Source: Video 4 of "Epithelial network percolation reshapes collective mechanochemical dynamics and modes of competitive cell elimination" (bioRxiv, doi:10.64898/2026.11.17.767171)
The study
The authors mix control MDCK (dog kidney epithelial) cells with DNA-damaged ones and follow ERK signalling, cell movement and the fate of both populations. Damaged cells (MWO) were treated with mitomycin C for 1 h, then washed; controls (DWO) received DMSO and the same washout.

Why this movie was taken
It belongs to a stencil experiment varying the size of control-cell clusters surrounded by damaged cells. Control cells were grown in stencil holes, the stencil was removed, and damaged cells were seeded around them. This is the large-cluster example (typical domain size about 600 µm); a companion movie shows about 220 µm. Control cells carry a nuclear ERK FRET biosensor (EKAREV-NLS): nuclear hue gives the FRET/CFP ratio (ERK activity), brightness the FRET-channel intensity. The colour bar is not in these frames. Damaged cells are magenta (Lifeact-mCherry). Single panel, confocal, 61 frames, printed clock 0 to 600 min (about 10 min per frame). Scale bar 100 µm.

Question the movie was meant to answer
How does ERK activity behave over space and time in a large control-cell cluster surrounded by damaged cells?

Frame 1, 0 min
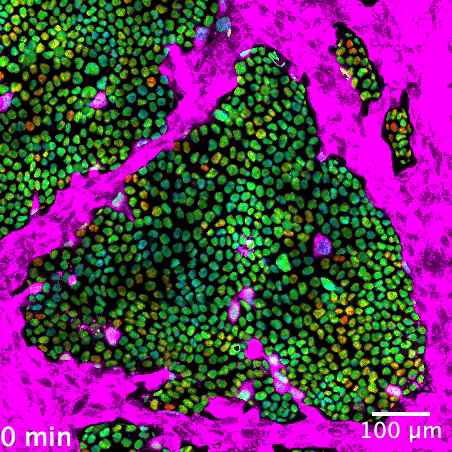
Control MDCK cells form a crowded epithelial sheet, roughly 700 µm across, enclosed by damaged neighbours; part of a second large control domain lies across a narrow strip of damaged cells, with much smaller islands nearby. Mitomycin C crosslinks DNA, which typically stalls division and leaves cells large and flat. Lifeact-mCherry shows their actin as a nearly continuous surround, and a few damaged cells sit isolated inside the control sheet.

In each control nucleus, EKAREV reports the balance between ERK and opposing phosphatases, although it also responds to CDK1 just before mitosis (PMC8548211), so groups of nuclei are safer evidence than single ones. In other MDCK experiments, an active cell sheds EGFR ligands and pulls on its neighbours, so ERK activity passes from cell to cell as waves that help orient migration. The experiment asks whether contact with damaged cells sets up such activity at the border, and whether it reaches the interior of a large cluster.

At the start, ERK activity is uneven but not organised around the border. Most nuclei have low-to-intermediate ratios, with higher-ratio nuclei (assuming the warm end means high ERK) in small patches both inside and at some edges. The small islands seem proportionally richer in them. The patchiness probably reflects spontaneous local pulses, but one frame cannot show whether they spread.

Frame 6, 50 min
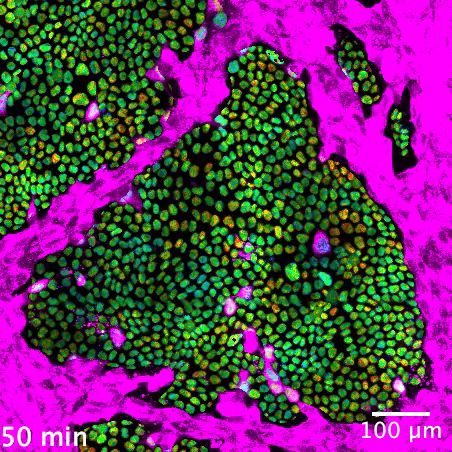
ERK activity is now travelling through the large cluster, not just flickering in place. High-ratio nuclei beside the narrow strip of damaged cells fall back, while nuclei progressively deeper in the sheet rise, so that by 50 min a loose, broken band lies well inside. The shift is roughly 100 µm in 50 min, about 2 µm/min, while the nuclei themselves move far less. The signal is therefore relayed between cells, and its speed suits the ligand- and tension-based relay described in other MDCK sheets, although EGFR is not tested here.

The opposite border also activates, with high-ratio nuclei appearing along its upper shoulder by 40–50 min as the earlier patch below subsides. These pulses weaken my earlier suggestion of purely local activity, but one passage does not show that damaged cells trigger them.

The lower small island stays rich in high-ratio nuclei until about 30 min, then drops almost together, probably because a pulse spans so few cells at once. The domain borders barely move.

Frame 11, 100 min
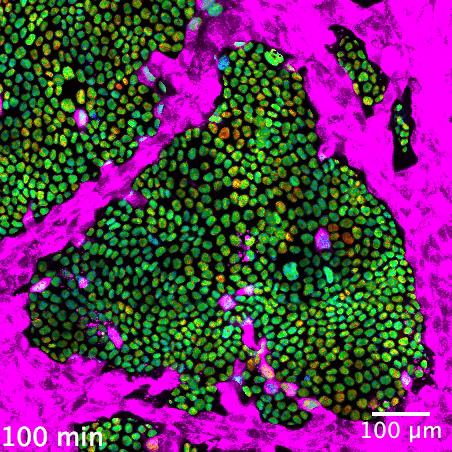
ERK activity in the large cluster does not keep moving as one front. The earlier interior band has largely faded by 70 min. Nuclei lining the neck's outer border, away from the strip, turn high at 60–70 min and subside by 80 min, while from about 70–80 min new high-ratio nuclei appear in the central sheet, forming a loose, scattered trail from the neck toward the opposite shoulder by 100 min. Most nuclei lining the lower strip stay low, so this later activity is not a simple second wave from that border. It may be relayed inward from the outer neck border, or interior cells may be starting pulses themselves.

On the shoulder, ratios near the border drop by 80 min, and a few nuclei deeper inside are high at 90–100 min. Shut-off behind each pulse fits negative feedback and a refractory period, known from other systems.

The borders are now shifting: the upper strip and control cells on both sides move 10–20 µm toward the neighbouring domain. Within the large cluster, this opposes the earlier inward ERK spread, as described in MDCK wound sheets (PMC7892579), but causation is untested here.

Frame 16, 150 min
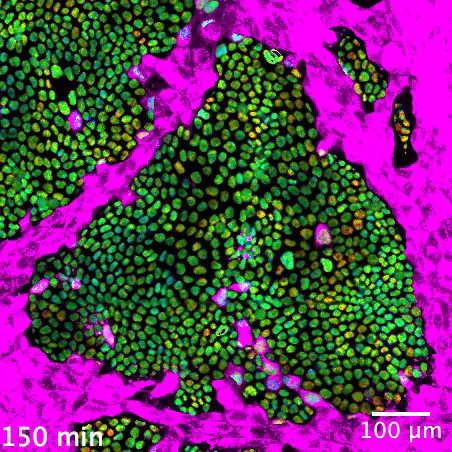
ERK activity passes through the cluster as short-lived, local pulses rather than one front. Beside the neck's strip border, high-ratio nuclei at 100 min give way to nuclei deeper in the sheet at 110–120 min, an inward shift of roughly 50 µm at about 2 µm/min, again faster than the cells move. By 130–140 min only scattered nuclei there stay high, so the relay probably weakens or meets refractory cells. The central trail was already active 20–30 min before this border fired, so it cannot have come from here; border-linked and separate interior pulses coexist.

The shoulder behaves differently. Its high-ratio patches shift and recur, ending at 150 min as a loose group reaching from near the border inward.

The control sheet also crowds locally. A diffuse clump forms in the neck around 110–120 min, and by 130–150 min nuclei radiate as a rosette around mCherry-labelled debris mid-sheet. Most nuclei at these sites stay low, so packing or clearing debris need not raise ERK.

The small islands pulse out of step: the upper one brightens in ratio around 130 min and then falls, while the slender one turns high at 140–150 min. No shared stimulus times all borders, although local damaged-cell contact could still trigger pulses.

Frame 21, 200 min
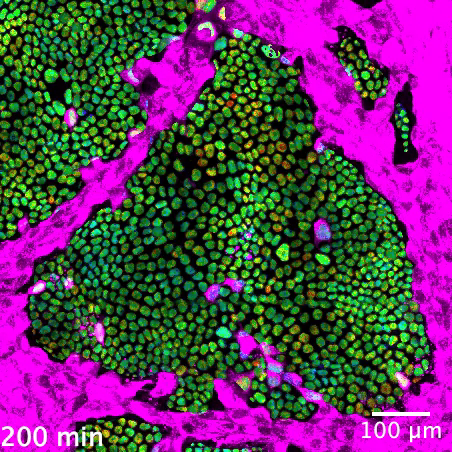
ERK pulses now recur in regions that fired earlier, so cells evidently recover and can respond again. In the neck, scattered high-ratio nuclei from about 180 min become a loose group reaching into the upper central sheet by 200 min, some 80–90 min after the previous neck pulse. Much of this group lies several cells from the border, with no clear front leading in from it, so it could be a weak relay or interior activation.

On the shoulder, the patches present at 150 min give way to high-ratio nuclei deeper in the sheet at 160–170 min, then mostly subside. This suggests another short inward relay that dies out.

The slender island drops by 160 min, just before its upper neighbour peaks at 160–170 min and falls again. Their different timing suggests each island runs its own activation and shut-off.

Control cells on both sides of the upper strip, and the strip itself, drift roughly 10 µm further toward the neighbouring domain, with no visible collapse of the cluster.

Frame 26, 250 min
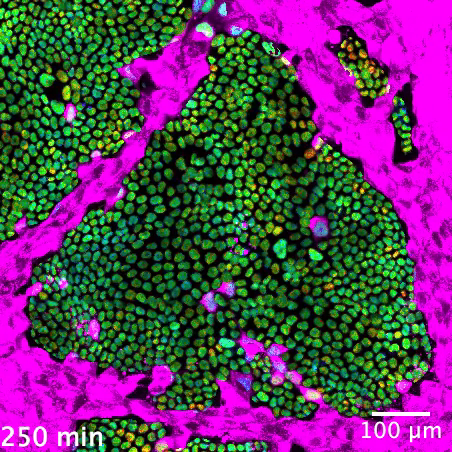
ERK activity from the previous neck pulse now travels deeper. High-ratio nuclei shift from the upper central sheet at 200–210 min toward mid-cluster by 220–230 min, again at roughly 2–3 µm/min, then mostly subside by 250 min. Whatever started this pulse, its later spread looks like a relay, which weakens the purely interior-activation reading in my last note.

Other pulses begin separately. The lower tip beside the strip fires at 210–220 min and switches off. Nuclei lining the neck's other border activate at 230 min and some slightly deeper ones by 240 min, leaving few high by 250 min. The upper island rises again, about 80 min after its last peak, consistent with recovery from a refractory period.

Around two damaged cells inside the sheet, control nuclei on one side rise at 220 min, then those on the other at 230 min, falling by 240–250 min. The damaged cells' nuclear signal also shifts and returns, so they may join the relay, although overlap with mCherry makes that reading uncertain. Most damaged-cell contacts stay quiet, so contact alone is not sufficient.

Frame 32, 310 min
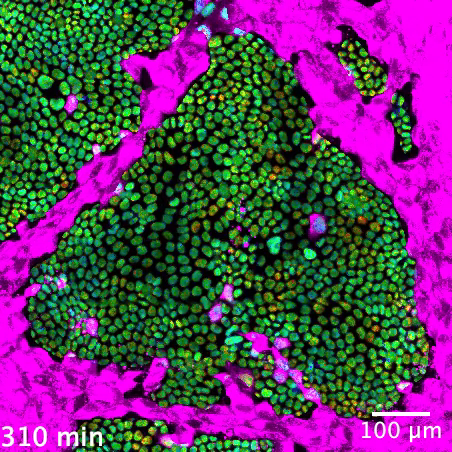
ERK activity now passes through a small group of control cells wedged between the internal chain of damaged cells and the nearby damaged pair. A few control nuclei beside the chain rise at 260 min, followed by chain cells at 260–270 min. By 280 min about eight to ten control nuclei on the far side are strongly high, and the activity then shifts toward the pair at 290–300 min, roughly 2–3 µm/min, before vanishing. The pair's nuclear signals also rise, the nearer cell first. This strengthens the idea that damaged cells participate, though mCherry overlap and an early rise in the nearer cell at 270 min leave the order uncertain.

On the shoulder, a compact patch rises at 290 min, peaks at 300 min around a diffuse, star-like centre and largely subsides by 310 min, leaving a few high nuclei deeper. The centre could be a cell being extruded; in MCF10A epithelia apoptotic cells trigger radial ERK waves (PMC11308913), but no extrusion is resolved here. A similar, sharper rosette forms mid-sheet at 280–300 min with no strongly active ring, so rosettes do not always go with a pulse.

The upper island subsides. The damaged strip has thinned at its narrowest, beside the neck, to about one cell, bringing the two control domains closer. The large cluster remains intact.

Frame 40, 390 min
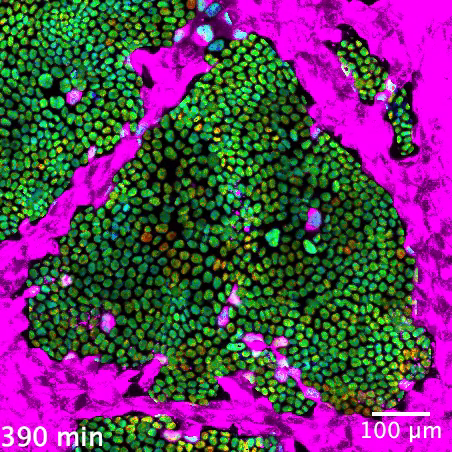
Control cells keep relaying short ERK pulses through the interior. Around the two unusually large nuclei mid-sheet, the one farther from the isolated damaged cell turns high at 320 min; the nearer one and the damaged cell's own nucleus follow by 340 min, roughly 3 µm/min, and then decline, the nearer nucleus last, by 360 min. This adds support for damaged cells joining a pulse, with the same mCherry caveat. The farther large nucleus fires again at 370 min, having also risen at 260 min, so one cell repeats its pulse every 50–60 min and each pulse lasts about 20 min or less.

Nuclei lining the neck's strip border fire at 350 min, and some slightly deeper follow. By 380–390 min a broken mid-sheet band is active, but a few nuclei there were already rising at 350–360 min, too early for a relay from that border at the usual speed. It probably combines interior activity with earlier pulses.

The upper island peaks around 340 min and then falls, roughly 90 min after its previous rise. A compact patch ignites at the lower shoulder by 390 min. The damaged strip beside the neck narrows further, to little more than 10 µm, so only a thin damaged bridge separates the two control domains there.

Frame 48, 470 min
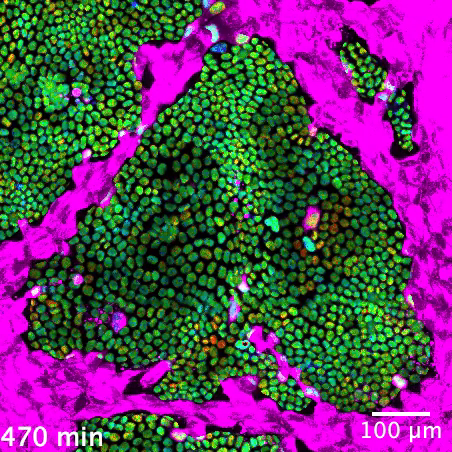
Control cells keep firing short, separate ERK pulses, and the mid-sheet band from 390 min fades by 420 min. Beside the internal damaged chain, a few control nuclei are high at 460 min while the lower cell of the damaged pair also reads high. By 470 min that cell has dropped and the control patch is larger, a modest local spread that leaves most of the sheet quiet. The isolated damaged cell reads high at 420 and 470 min, with some control neighbours already rising at 460 min. It may follow them rather than lead, with the same mCherry caveat.

In the neighbouring domain, control cells within about 50 µm of an internal damaged cell switch ERK on together at 400 min, just as that cell shrinks. The inner nuclei begin to fall at 410 min while some outer ones stay high, and all shut off by 420 min, when mCherry fragments are scattered there. The damaged cell is probably dying or being extruded; in MCF10A epithelia, apoptosis sends ERK waves radially into neighbours (PMC11308913). From 440 min a dense rosette of control nuclei gathers beside the remnant, without an equally strong ERK response.

The upper island fires again at 400–410 min, only about 60–70 min after its last peak. Damaged cells in the large cluster's strip-side half shift 15–20 µm inward, probably carried by the sheet, while its outer border barely moves.

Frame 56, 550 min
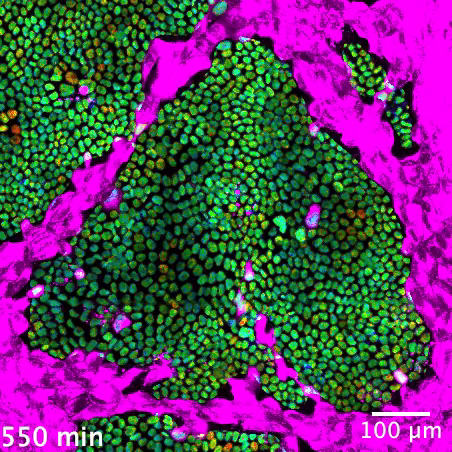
Control cells near the isolated damaged cell relay another ERK pulse deeper into the sheet. The damaged cell reads high at 470–480 min while control nuclei alongside it rise. By 500 min the damaged cell has dropped, and the active group lies roughly 60 µm further toward the lower shoulder, about 3 µm/min, before fading by 510 min. Nuclei beyond this damaged cell, toward the outer border, are high again at 550 min, about 80 min later, which fits recovery from a refractory period.

The patch beside the internal chain grows to about ten nuclei at 480 min but has largely switched off by 490 min, so not every pulse travels far. At 540 min the lower cell of the damaged pair reads high, followed at 550 min by one or two adjoining control nuclei. Here the damaged cell may lead, with the same mCherry caveat, but the response is tiny.

The upper island peaks near 500 min, about 90 min after its last pulse. The damaged pair drifts another 10–20 µm inward, while the outer border holds.

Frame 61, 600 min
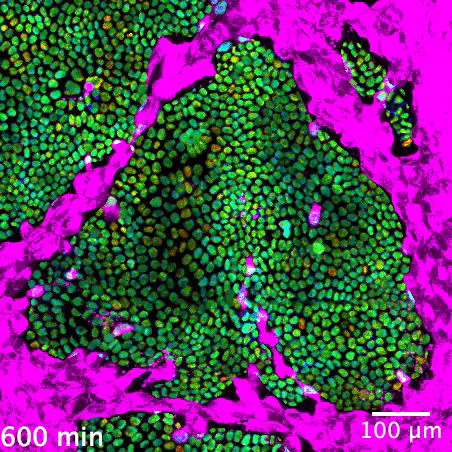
Control cells relay ERK activity past the isolated damaged cell, this time from the outer-border side. The patch seen at 550 min shifts obliquely and becomes a strong group beside that cell by 570 min. The damaged cell's own signal peaks only at 580 min, as control nuclei on its interior side rise, and both largely subside by 590–600 min. Here the damaged cell follows rather than starts the pulse, with the same mCherry caveat.

Two or three nuclei near the neck's strip border fire at 560 min and stay high to 580 min, when one or two about 65 µm deeper are also high; this is too few to establish a relay. By 600 min a loose mid-sheet band is active, although scattered earlier activity there suggests more than one source. Beside it, a diffuse, star-like rosette sharpens at 590–600 min with some high-ratio neighbours. This is possibly an extrusion, but nearby activation began before the rosette was distinct, so it need not be the trigger.

After 10 h the large cluster remains intact, with recurrent local pulses and no active rim around the whole border; only the lower shoulder corner has stayed richer in high-ratio nuclei for most of the movie. The sheet is quieter and more crowded: the strongly active share has fallen from about 8% to 3% of nuclei, while nuclei counted across the control domains rise by about a fifth. The damaged strip is still only about 10 µm wide beside the neck.

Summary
Control MDCK cells switch ERK on briefly, pass the activity to neighbours and then shut it off. From 0 to 50 min, activity beside the damaged-cell strip shifted about 100 µm into the large cluster while the nuclei moved far less, so the cells relayed it. Later pulses were shorter and more scattered. Some ran inward from the neck (100–120 and 200–230 min), others crossed groups beside internal damaged cells (260–300 and 480–500 min), and some had no clear border origin. Spread was usually 2–3 µm/min. Cells and regions fired again after roughly 50–100 min, which suggests shut-off and recovery. Small islands pulsed out of step with one another. In other MDCK sheets, waves fade when all four EGFR ligands are removed (PMC8548211); neither ligands nor mechanical pulling were tested here. Over 10 h the strongly active share of control nuclei fell from about 8% to 3% while the sheet became more crowded. The strip of damaged cells beside the neck thinned from about 30 to 10 µm. At 600 min the cluster was intact, with a loose mid-sheet band still active.

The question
ERK activity in this large cluster is patchy, recurrent and locally propagating, without a wave sweeping the whole cluster. There is no active rim around the whole border: away from the lower shoulder corner, which stays elevated, cells near damaged neighbours are active hardly more often than interior cells. The inward relay from the border is clearest at 0–50 min; the 100–120 min one is short, and the 200–230 min one starts several cells in. Activity does reach the interior. Broken mid-sheet bands at 380–390 and 600 min probably combine several sources. Most border contacts are quiet at any one time, so contact with damaged cells does not continuously activate ERK. In the small-cluster companion, ratios vary less between nuclei, which fits weaker pulsing, but its display scale may differ. In the study's control-only sheet the high-ratio tail grows over 8 h instead of shrinking. The movie answers the question partly: it shows the patterns, but not whether damaged cells cause the decline, since crowding rises too. Per-nucleus ratios on one scale, from control-only sheets of the same size and density, would separate these.

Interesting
Internal damaged cells seem to join ERK pulses, notably at 260–300, 340 and 580 min, so mitomycin-treated cells may still relay the signal. Confidence is low to moderate because mCherry overlaps their nuclear signal. Imaging unlabelled damaged cells carrying the biosensor, with and without an EGFR inhibitor, would test this.

The tissue partly reverses its drift. The lower cell of the internal damaged pair moves about 40 µm toward the neighbouring domain by 250 min, and its sideways part is undone by 560 min. Movement lengthwise toward the neck is not undone: the isolated damaged cell and the mid-sheet debris end about 60 µm along it. Nearby islands shift less than 10 µm, arguing against stage drift. I am fairly confident of the movement, but a collective mechanical oscillation is a guess. Velocity mapping, traction microscopy and ERK inhibition would test it.

Star-like rosettes keep appearing: around mid-sheet debris at 130–150 min, mid-sheet and on the shoulder near 300 min, in the neighbouring domain after a damaged cell fragments, and near the neck at 590–600 min. Only some have strongly active neighbours. They could be extrusions or crowded, raised cells; confidence is low. Z-stacks with caspase and membrane reporters would distinguish these and show whether ERK rises first.

